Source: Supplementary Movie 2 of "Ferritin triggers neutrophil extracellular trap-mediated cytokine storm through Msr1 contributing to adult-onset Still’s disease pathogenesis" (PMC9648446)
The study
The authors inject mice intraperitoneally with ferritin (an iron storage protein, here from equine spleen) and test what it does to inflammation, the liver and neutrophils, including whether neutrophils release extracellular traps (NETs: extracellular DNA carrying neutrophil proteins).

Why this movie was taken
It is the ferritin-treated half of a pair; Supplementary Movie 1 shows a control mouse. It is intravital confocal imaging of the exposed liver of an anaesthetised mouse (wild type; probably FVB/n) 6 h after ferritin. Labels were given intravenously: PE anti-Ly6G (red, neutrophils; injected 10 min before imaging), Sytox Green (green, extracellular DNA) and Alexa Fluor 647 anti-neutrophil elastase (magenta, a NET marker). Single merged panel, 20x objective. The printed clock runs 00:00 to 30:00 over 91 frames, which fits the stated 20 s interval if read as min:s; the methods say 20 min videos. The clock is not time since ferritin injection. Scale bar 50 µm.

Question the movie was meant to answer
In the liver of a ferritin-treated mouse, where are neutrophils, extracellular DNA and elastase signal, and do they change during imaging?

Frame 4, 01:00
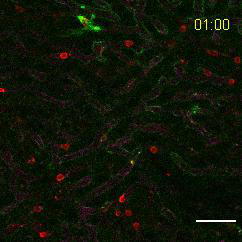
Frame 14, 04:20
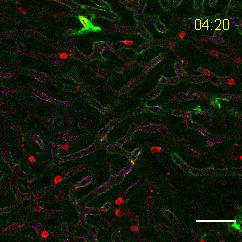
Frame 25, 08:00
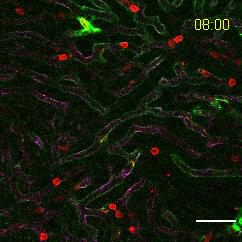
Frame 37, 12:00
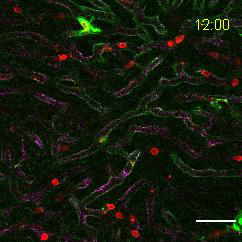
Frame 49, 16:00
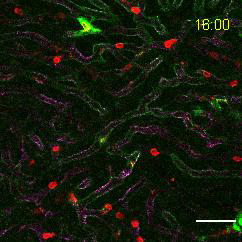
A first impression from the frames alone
The best triple-label NET candidate may be a small fragment and not the large DNA deposit. A small fragment in this sinusoid is positive for Ly6G and Sytox as soon as the tracers arrive. The vessel tip beside it has puncta positive for both Sytox and elastase antibody. The same sinusoid then develops one of the densest elastase patches in the field, clear by about 08:00 to 12:00 and still present at 30:00. The large deposit has abundant DNA but no clear elastase coat. Three NET-associated signals in one short vessel segment therefore make this inconspicuous site the stronger candidate for anchored neutrophil material. Antibody trapped by a resident macrophage that ate a neutrophil fragment would look similar.

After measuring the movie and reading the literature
A tiny neutrophil fragment beside an elastase-stained vessel wall
At one spot in the liver of one ferritin-treated mouse, a speck about 3-4 µm wide carrying neutrophil and DNA labels stays fixed for 30 minutes near the densest elastase-antibody staining in view, but the elastase is not shown to be part of it, and vessel wall that close to such staining is common in this field.

What speaks against the claim comes first. A triple-label NET candidate needs elastase on the fragment, and that is not seen. In the paper's separate elastase panel the fragment's position is only a dim wall line. Closeness does not rescue it: the nearest elastase patch is 7.3 µm away, but 41.5% of vessel pixels are as close to one of the 52 patches. The nearest of the five brightest is 17.4 µm away, matched by 10.5% of vessel pixels. The tests that would decide (isotype, F4/80, histone, DNase, raw channels) cannot be run.

The fragment itself is real. It is a 3-4 µm body, red in all 91 frames and static within about 1 px. It carries Ly6G label before Sytox reaches the field (DNA excess 4) and becomes DNA-positive as the dye arrives (30, later 42), with Ly6G unchanged. Separate channels in Fig. 2e show both labels. It is not the only such site: of 14 Ly6G sites present throughout, 3 gain DNA label, namely this one, the large deposit and a vessel junction.

The elastase stretch is also real and ranks first in 3 of 3 windows, at first by a hair. It rises with its neighbours, carries little Sytox, and is entered by no Ly6G-bright cell in 91 frames; the same test fires in 196 of 249 boxes elsewhere. The vessel tip is lined by Sytox and elastase in separate panels. The movie's own puncta cannot show this, because its compression couples the channels.

The negative half of the claim holds better. The large deposit, which the paper enlarges, is dark in the elastase panel. Its blue/green ratio of 0.14 points the same way, although its absolute blue (22) is not far below the fragment's (30). A liver NET study already warned against calling Sytox-bright cells without elastase and histone NETs.

The best account, at about 50%, is a lodged neutrophil fragment or large vesicle near a wall that binds the stains. Such Ly6G-positive vesicles are published in endotoxaemic liver, on endothelium, on elastase-positive NETs and inside Kupffer cells. A macrophage-held fragment with trapped antibody is 30%: control sinusoids bind the antibody too, more weakly (2 patches against 52), and the clone is listed for human with mouse use by citation. A single anchored NET is 12%.

Seen: one fragment, one vessel, one mouse. Untested: origin, attachment and any link between fragment and elastase. What remains new is small: the ferritin setting and DNA label on the fragment.

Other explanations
1. Fragment held by or inside a Kupffer cell, with antibody trapped by that cell or by endothelium: 30%. For: fixed position; Kupffer cells engulf neutrophil vesicles; liver Fc receptors take up antibody; control sinusoids collect the same anti-elastase; the anti-elastase clone G-2 (sc-55549) is a mouse monoclonal listed for human, with mouse validation only by citation. Against: more elastase signal after ferritin than in control (52 vs 2 patches); Sytox labels the fragment at the first frame with tracer. No F4/80 or isotype image to test it.
2. Anchored NET from one neutrophil, with Ly6G, DNA and elastase: 12%. For: three labels in one short vessel segment, tip wall positive for two in separate panels. Against: elastase does not peak on the fragment, little Sytox on the stretch, no visit (0 of 91 frames), proximity common.
3. Part of a dying or non-neutrophil cell cut by the focal plane: 8%. Against: stable core for 30 min.
4. Codec or bleed-through: rejected for Ly6G+DNA at the fragment; not excluded for pixel-level elastase/Sytox puncta in the movie.

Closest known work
PMC10897202 (opened), nearest: endotoxaemic mouse liver, Ly6G+ vesicles (cut at 3 µm, larger called clusters), stationary on endothelium, overlapping elastase+ NETs, some engulfed by Kupffer cells. Left as new: ferritin as the trigger, and Sytox on the Ly6G+ body itself, which I did not see in the passages read.
PMC4389265 (opened): MRSA infection, DNA, histone and elastase line sinusoid walls; Sytox+ Kupffer cells and hepatocytes without elastase/histone are not counted as NETs. This already gives the rule against the large deposit. Differs: infection, histone label.
PMC11031483 (opened): putative Ly6G+ microparticles in cremaster vessels after LPS; different organ.
PMC8795706 (opened): antibody uptake by liver endothelium; supports the trapping rival.
PMC10837893 (search hit only): ferritin and NETs in lung injury.

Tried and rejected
Repeated frames and drift (none; <=0.4 px). Green as autofluorescence or PE spill (red present without green in frames 1-2). Movie G-B correlation as colocalisation evidence (red-blue is equally 0.99; codec). Neutrophil delivering the elastase during filming (0 of 91 frames; test positive in 196 of 249 other boxes). Uniqueness of the fragment (3 of 14 persistent Ly6G sites gain DNA). Special closeness to elastase (41.5% of vessel pixels as close). Corrections: my first report gave 12-13 µm from fragment to brightest patch; the measured value is 17.4 µm. My first box for the deposit was misplaced and replaced in a check. I earlier called the junction elastase-low; its 3x3 blue is 46, so the movie alone does not support that.

